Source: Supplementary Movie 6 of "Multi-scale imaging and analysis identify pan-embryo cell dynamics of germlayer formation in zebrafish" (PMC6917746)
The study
The authors image whole living zebrafish embryos with a custom four-lens light sheet microscope, assign cells to germlayers by reporter expression, and track them through gastrulation.

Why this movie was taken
It shows computed cell tracks, not raw fluorescence, with the layers separated. Wild-type background embryos carry three reporters: h2afva-mCherry (all nuclei), mezzo:eGFP (mesendoderm) and sox17:H2B-tBFP (endoderm). Channel subtraction assigns cells to layers. Left, cyan: epiblast (cells without mesendodermal markers; late, prospective ectoderm). Middle, red: mesendoderm. Right, yellow: endoderm; the paper notes that some of the earliest yellow signal in its images is non-specific. Each filled circle is a cell's current position; its trail covers the previous 10 time points (20 min). Whole-embryo rotation was removed by registration. The bar below runs from 4 to 14 h post fertilisation (hpf). No scale bar; the viewing side is not stated.

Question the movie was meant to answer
How do cells of each germlayer move, and how does their distribution over the embryo change with time, layer by layer?

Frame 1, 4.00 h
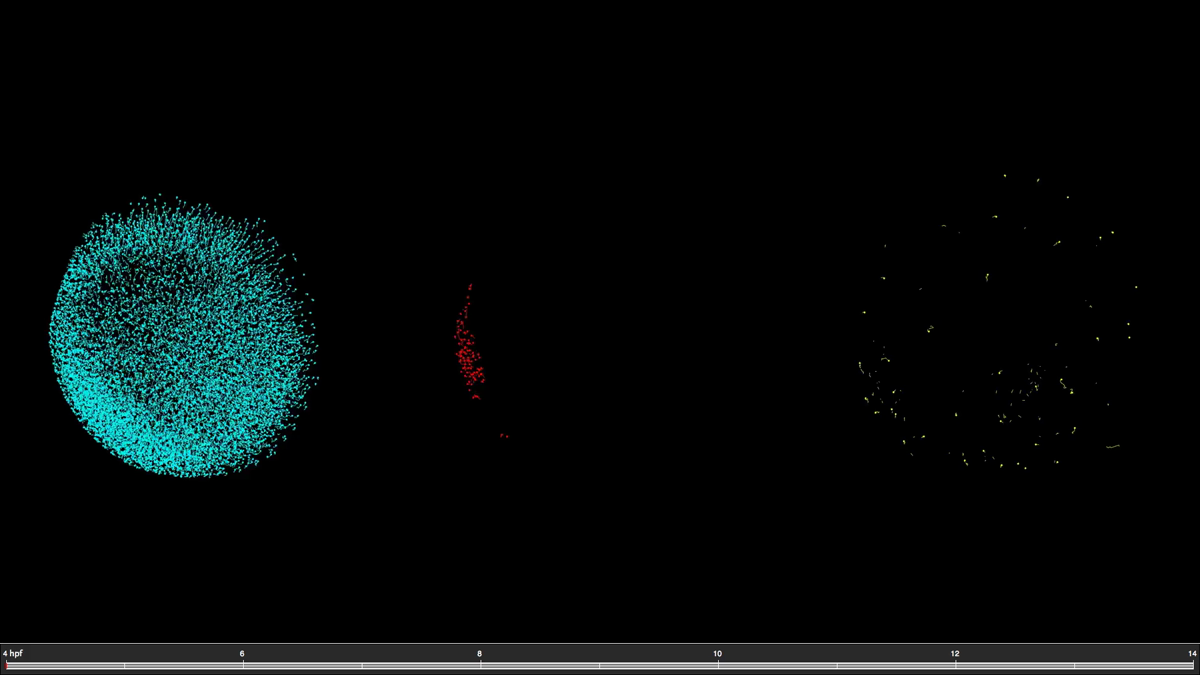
The zebrafish embryo at about 4 h is a cap of several thousand blastoderm cells sitting on one large yolk cell, and germlayer fate is only starting to separate. From other work, Nodal ligands from the yolk syncytial layer and the blastoderm margin induce marginal cells to become mesendoderm, switching on targets such as mezzo; the highest, longest exposure drives sox17 and endoderm. Cells shielded from Nodal remain epiblast. Epiboly then spreads the blastoderm over the yolk, mesendoderm internalises at the margin, and convergence and extension gather cells into a body axis. These tracks will show how each layer contributes to that.

At present nearly every tracked cell is still classed as epiblast, filling a dense, rounded cap with short trails and no obvious common direction. Mezzo:eGFP marks only a small arc of cells on one side, plus two outlying cells, so mesendoderm induction has begun locally rather than around a whole ring. That sector is probably the dorsal margin, where maternal β-catenin starts Nodal signalling early, though the frame alone cannot prove it. The scattered endoderm-class spots form no coherent population, and since sox17 normally comes on nearer gastrulation, many are probably non-specific signal.

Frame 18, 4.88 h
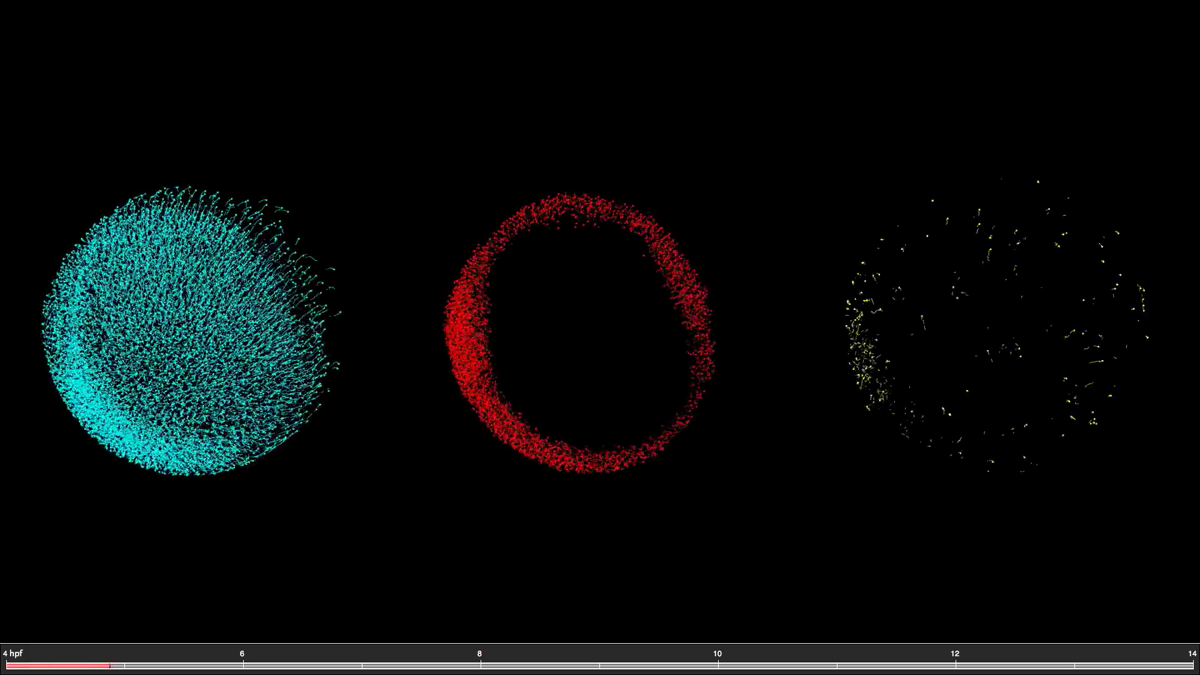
Mesendoderm induction has spread from one sector to the whole margin. The mezzo-positive arc extends along the rim as isolated positive cells appear on the opposite side from about 4.3 h. These patches fill in and join into a closed ring by about 4.7 h, which then thickens. Cells turn positive far from the first arc and show only short trails, so this is recruitment in place, not migration around the embryo. The likely cause is Nodal from the yolk syncytial layer reaching threshold at different times around the margin, with later cell tiers widening the band; GFP maturation delays the readout. The original sector stays broadest and densest, supporting its dorsal identity without proving it.

Epiblast trails have lengthened and aligned, many pointing outward at the edge, consistent with doming and the start of epiboly. Endoderm-class spots now cluster beside the strongest mezzo sector. These could be early sox17 cells, perhaps dorsal forerunners, but non-specific signal remains possible.

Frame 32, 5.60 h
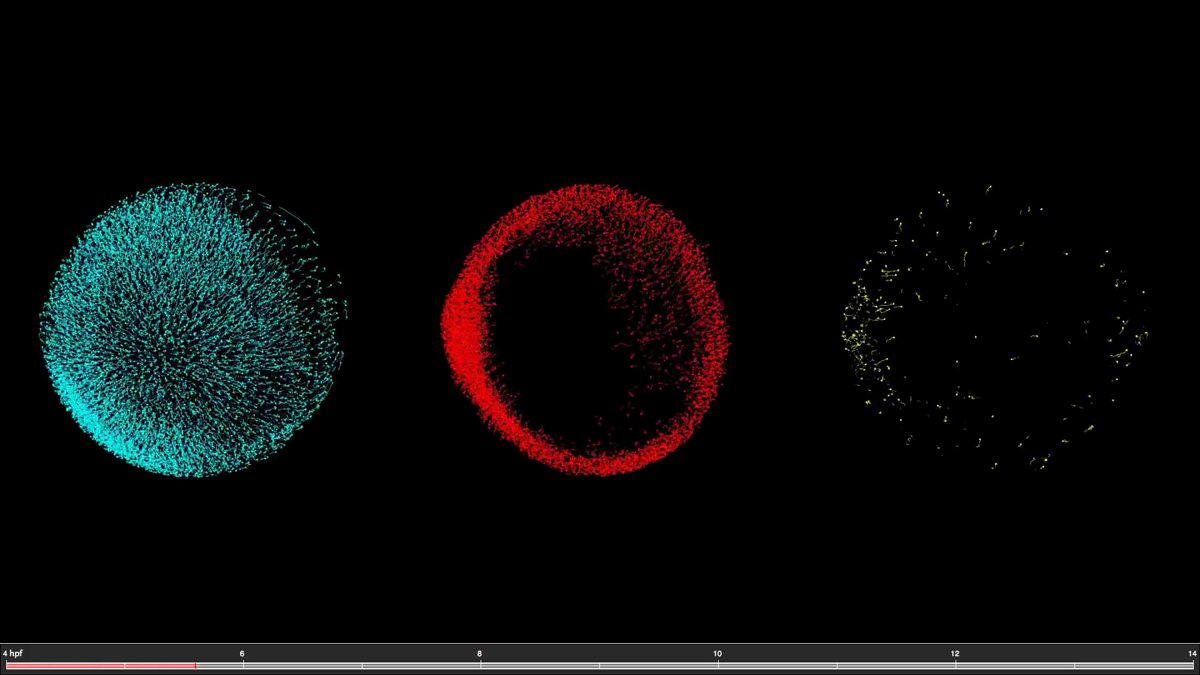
Epiboly now carries the whole blastoderm toward the vegetal side while mesendoderm gathers at the margin. Epiblast trails, largely parallel earlier, now radiate from a central point, which suggests we look along the animal-vegetal axis at a sheet spreading over the yolk; because the yolk interior holds no tracked nuclei, the cap could be seen from outside or through the yolk. Deep-cell radial intercalation and the pull of the yolk syncytial layer probably drive this.

The mezzo-positive ring widens slightly, and its original sector becomes markedly denser and bulges outward. That fits cells accumulating at a prospective dorsal margin ahead of shield formation, though continued induction could add cells too; internalisation cannot be resolved here.

Opposite this sector, isolated mezzo-positive cells appear inside the ring from about 5.0 h and multiply into a broad, sparse field. Their scattered onset argues for newly detected reporter rather than a migrating front. They may be higher tiers reached by Nodal, or yolk syncytial or surface-layer nuclei assigned to this class.

Endoderm-class spots thin centrally but persist beside the dense sector, some now with longer trails, making a real sox17 population there more plausible.

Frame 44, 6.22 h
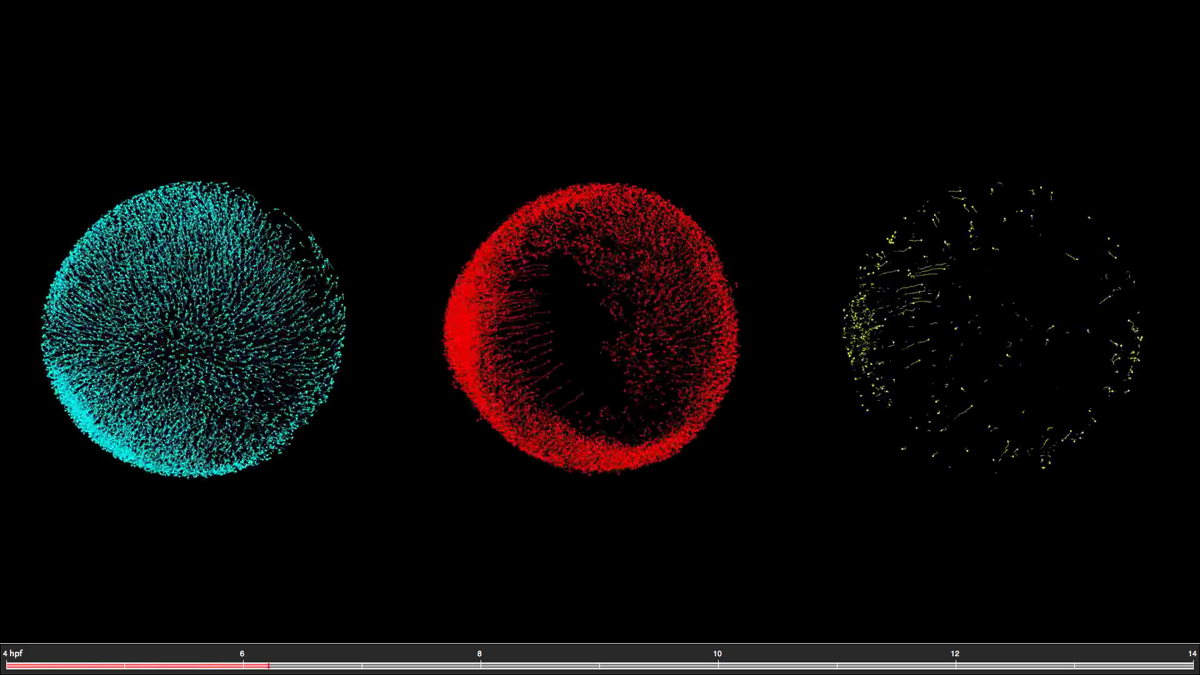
Gastrulation movements have become directly visible: mesendoderm cells are leaving the margin and migrating toward the animal pole. From about 5.7-5.8 h, mezzo-positive cells advance inward from the dense sector and its flanks on long, nearly straight, parallel trails, and the front keeps moving through 6.22 h. Epiblast trails still radiate outward, so the two populations move in opposite directions over the same region. This implies that mesendoderm has internalised and is crawling beneath the epiblast, though depth is not shown. The timing fits shield stage and strengthens the sector's dorsal identity.

The straight trails suggest directed migration. If the embryo is about 0.7 mm across, the front advances at about 3 µm/min and some leading cells at about 5 µm/min. Prechordal plate moves at about 2.3-2.4 µm/min in other work (PMC4339552), so these leaders may be faster anterior mesendoderm ahead of it, although leftover rotation could add speed.

Endoderm-class cells also travel inward beside this front, making a real sox17 population there much more likely.

The opposite mezzo field keeps filling in but sends out no comparable streaming front, so continued reporter detection in place still explains it best. Elsewhere the ring also thickens, perhaps as internalisation spreads around the margin.

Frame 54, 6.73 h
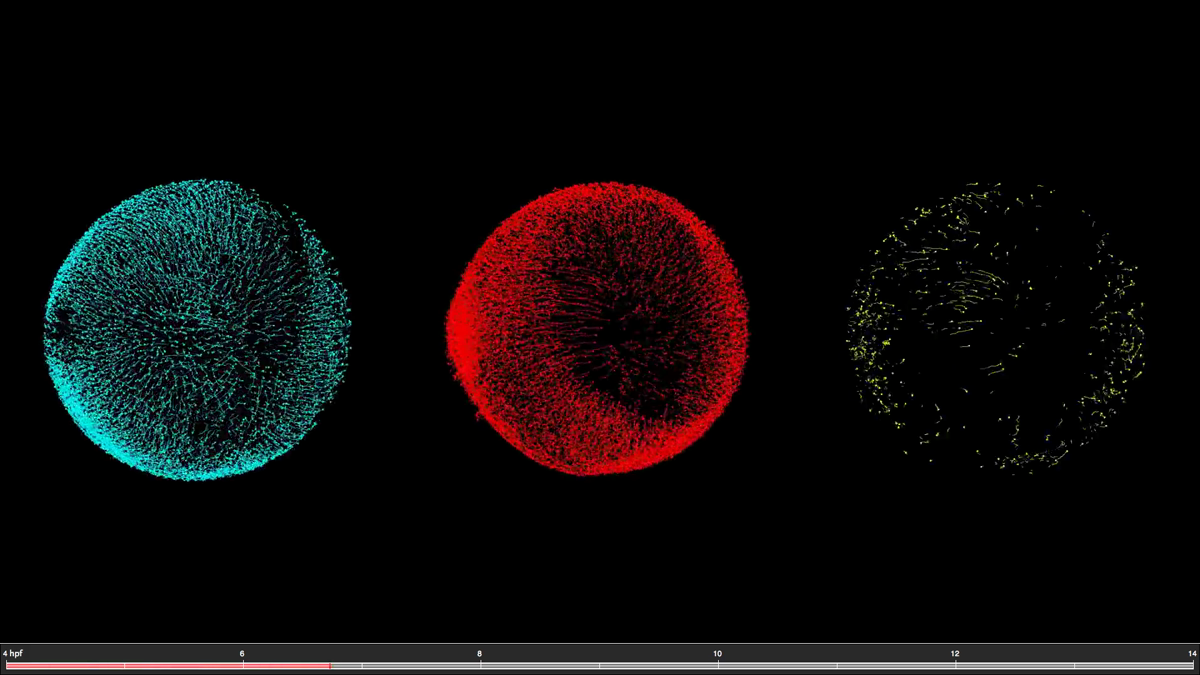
Dorsal mesendoderm has now migrated as far as the centre from which epiblast had been spreading, presumably near the animal pole. Its leading cells keep their straight, near-parallel trails as they cross most of the mezzo-negative gap, and by about 6.6 h the front meets the sparse mezzo field from the opposite side. This sustained directionality fits anterior mesendoderm migrating collectively, with broader lateral mesendoderm filling in behind. Prechordal plate may lie farther back, since the dense sector at the margin has not dispersed into the stream. One lateral flank also advances as a dense band, leaving a shrinking clear area between it and the sparse field.

The sparse field has become radially ordered like the epiblast. This suggests many of its cells are carried by epiboly, favouring higher-tier, surface or yolk syncytial nuclei over internalised migrants.

Endoderm-class cells advance with the dorsal stream, while more appear around the lateral and opposite margin, mostly with short, variable trails. sox17 reporter onset is thus probably spreading around the margin.

Epiblast cells thin at the dorsal edge, leaving a small notch by 6.73 h where mezzo signal is densest, through internalisation or reassignment to mesendoderm.

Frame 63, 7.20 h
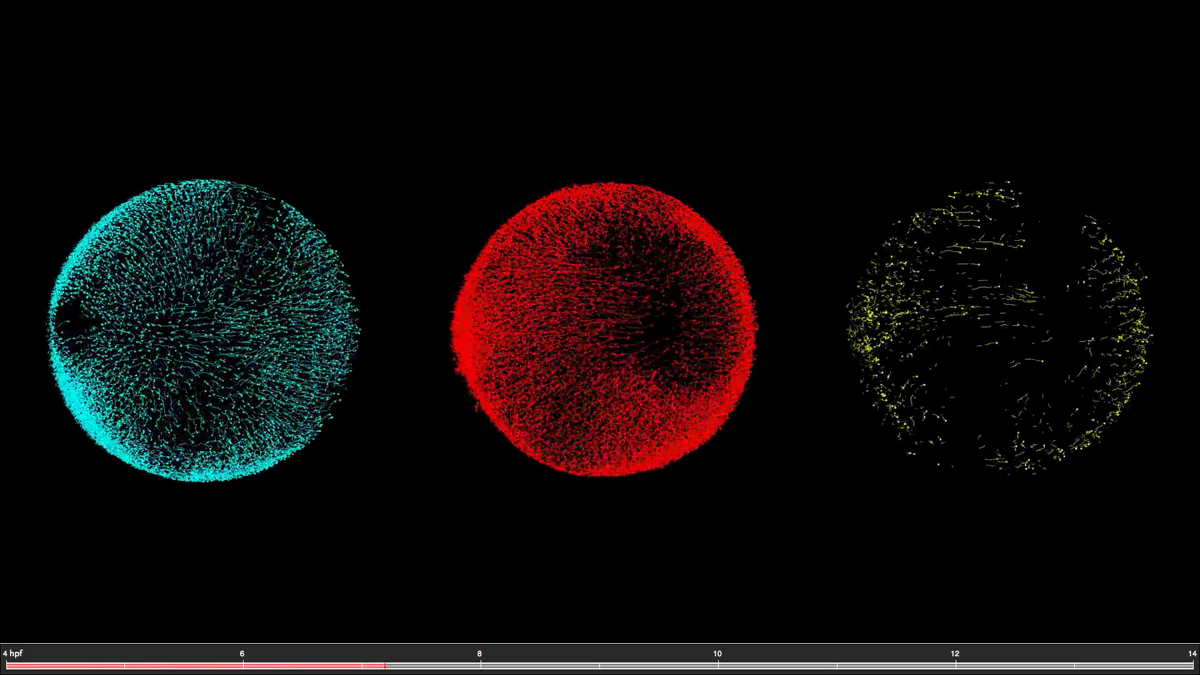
The dorsal mesendoderm stream keeps advancing and now passes beyond the centre of the animal region toward the opposite side. Its leading cells, still on long parallel trails, have moved the front forward by roughly a fifth of the embryo's diameter in under half an hour. With the lateral flank advancing too, the mezzo-poor area shrinks and shifts toward the opposite margin. Sparse-field cells ahead show no comparable advance toward the stream, so the gap seems to close mainly by advance of the dorsal and lateral migrants. Leftover rotation could exaggerate the shift.

Endoderm-class cells form a longer, more aligned dorsal stream in step with mesendoderm, suggesting shared guidance or joint transport. Opposite cells become more numerous but stay mostly near the margin, consistent with later onset and less directed movement.

The epiblast-free notch at the dorsal edge deepens between dense flanks and is filled by a compact mezzo-dense patch. This patch stays behind the stream's leaders and is the better candidate for the prechordal plate. Probably nearly all nuclei there are now classed as axial mesendoderm, though bright mezzo signal beneath could also reclassify overlying epiblast.

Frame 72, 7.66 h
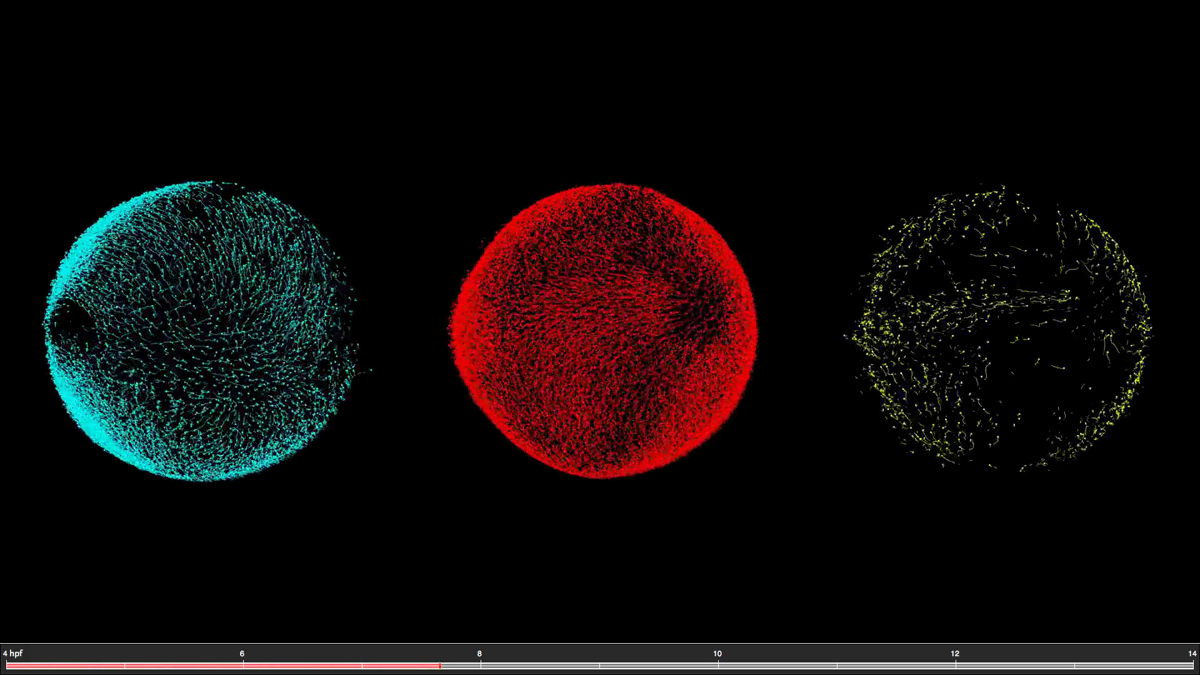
Convergence toward the dorsal side is now joining animalward migration. Mesendoderm cells first keep advancing on long, straight trails, then from about 7.5 h a denser central stream stands out as trails beside it tilt obliquely. The mezzo-poor area shrinks to a small wedge near the opposite margin. This fits fast anterior mesendoderm leading, with lateral mesendoderm starting to converge behind and beside it, while the compact mezzo-dense patch, probably prechordal plate, remains at the dorsal notch.

Endoderm-class cells resolve into a narrow file along the central stream and a more dispersed dorsolateral population with varied headings. The file probably shares the axial mesendoderm's path; elsewhere, the varied headings fit the low-persistence dispersal described for early endoderm.

Epiblast cells thin on the opposite side and pack more densely on the flanks of the dorsal notch, while their radial trails bend into curves. Dorsal convergence is likely, perhaps with drag from the mesendoderm beneath, as shown in other work. However, curved trails appear in all layers, so residual rotation may contribute.

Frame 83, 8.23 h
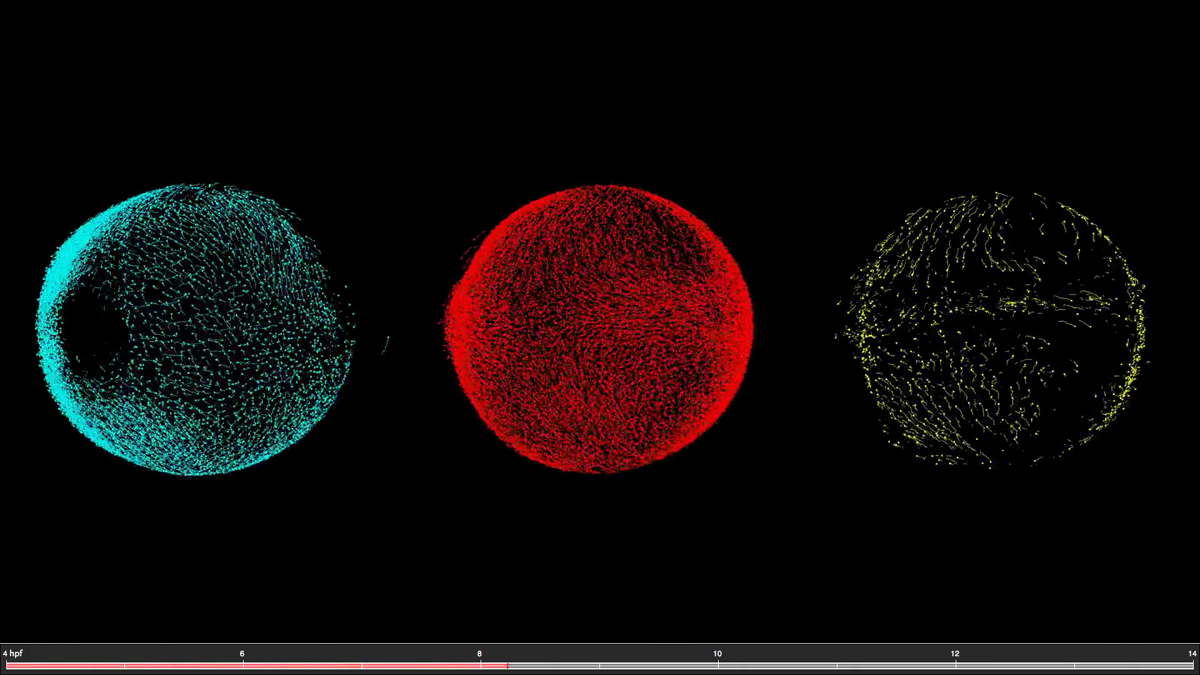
Convergence toward the dorsal midline now organises endoderm as well as mesendoderm. Sox17-class cells on both sides, with varied headings at 7.66 h, acquire longer oblique trails by about 7.9-8.1 h, roughly mirrored across the axis. The cells sit at the end of each trail nearer the midline and the original mezzo-dense sector, so both flanks are moving dorsally. This fits the known mid-gastrula switch from low-persistence dispersal to dorsal convergence. The central file advances away from that sector instead, leaving fewer cells behind it and clear spaces alongside, so this file and the lateral endoderm probably move under different influences.

Mesendoderm shrinks the mezzo-poor wedge to a small hole by 7.9 h and nearly fills it by 8.23 h, as the stream's leading cells meet mesendoderm opposite.

The epiblast-free dorsal notch widens inward from the embryo's edge and becomes an oval bordered by dense epiblast on its outer side. The mezzo-dense patch that fills it moves inward with it, so the dorsal side is probably turning toward us. Reclassification over axial mesendoderm could also enlarge the gap.

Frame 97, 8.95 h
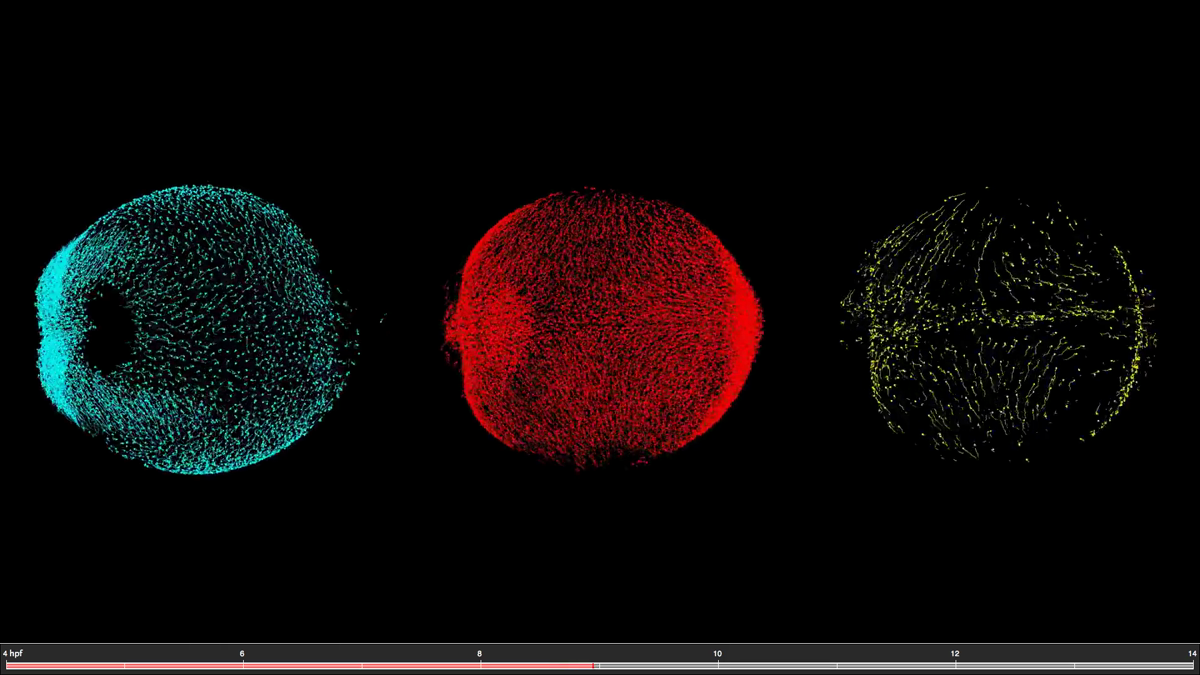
Bilateral convergence is now drawing mesendoderm and endoderm onto one midline. Endoderm trails on both sides straighten and fan toward it, tilting toward opposite ends of the axis, as expected when dorsal convergence is coupled to extension. Meanwhile the central file fills in and, by 8.85-8.95 h, spans nearly the whole visible face. Central epiblast trails shorten over the same period, so residual rotation alone cannot explain this convergence. Mesendoderm trails also turn toward the midline, and cells thin at one lateral edge.

From about 8.5 h, the mezzo-dense patch stands out as a compact disc at one end of the midline, matching the epiblast gap. It descends without a break from the dense sector once seen at the embryo's edge, so it has come into view rather than newly formed. It is probably prechordal plate, with overlying nuclei reclassified by its strong signal. Epiblast around the gap packs into two flanking lobes, perhaps converging neural plate. Mesendoderm also concentrates at the opposite end, possibly the posterior margin.

A midline crossing the face means we now look mainly at the dorsal side, with the patch marking its likely anterior end. The embryo's displayed orientation has therefore probably changed since 6 h, despite registration.

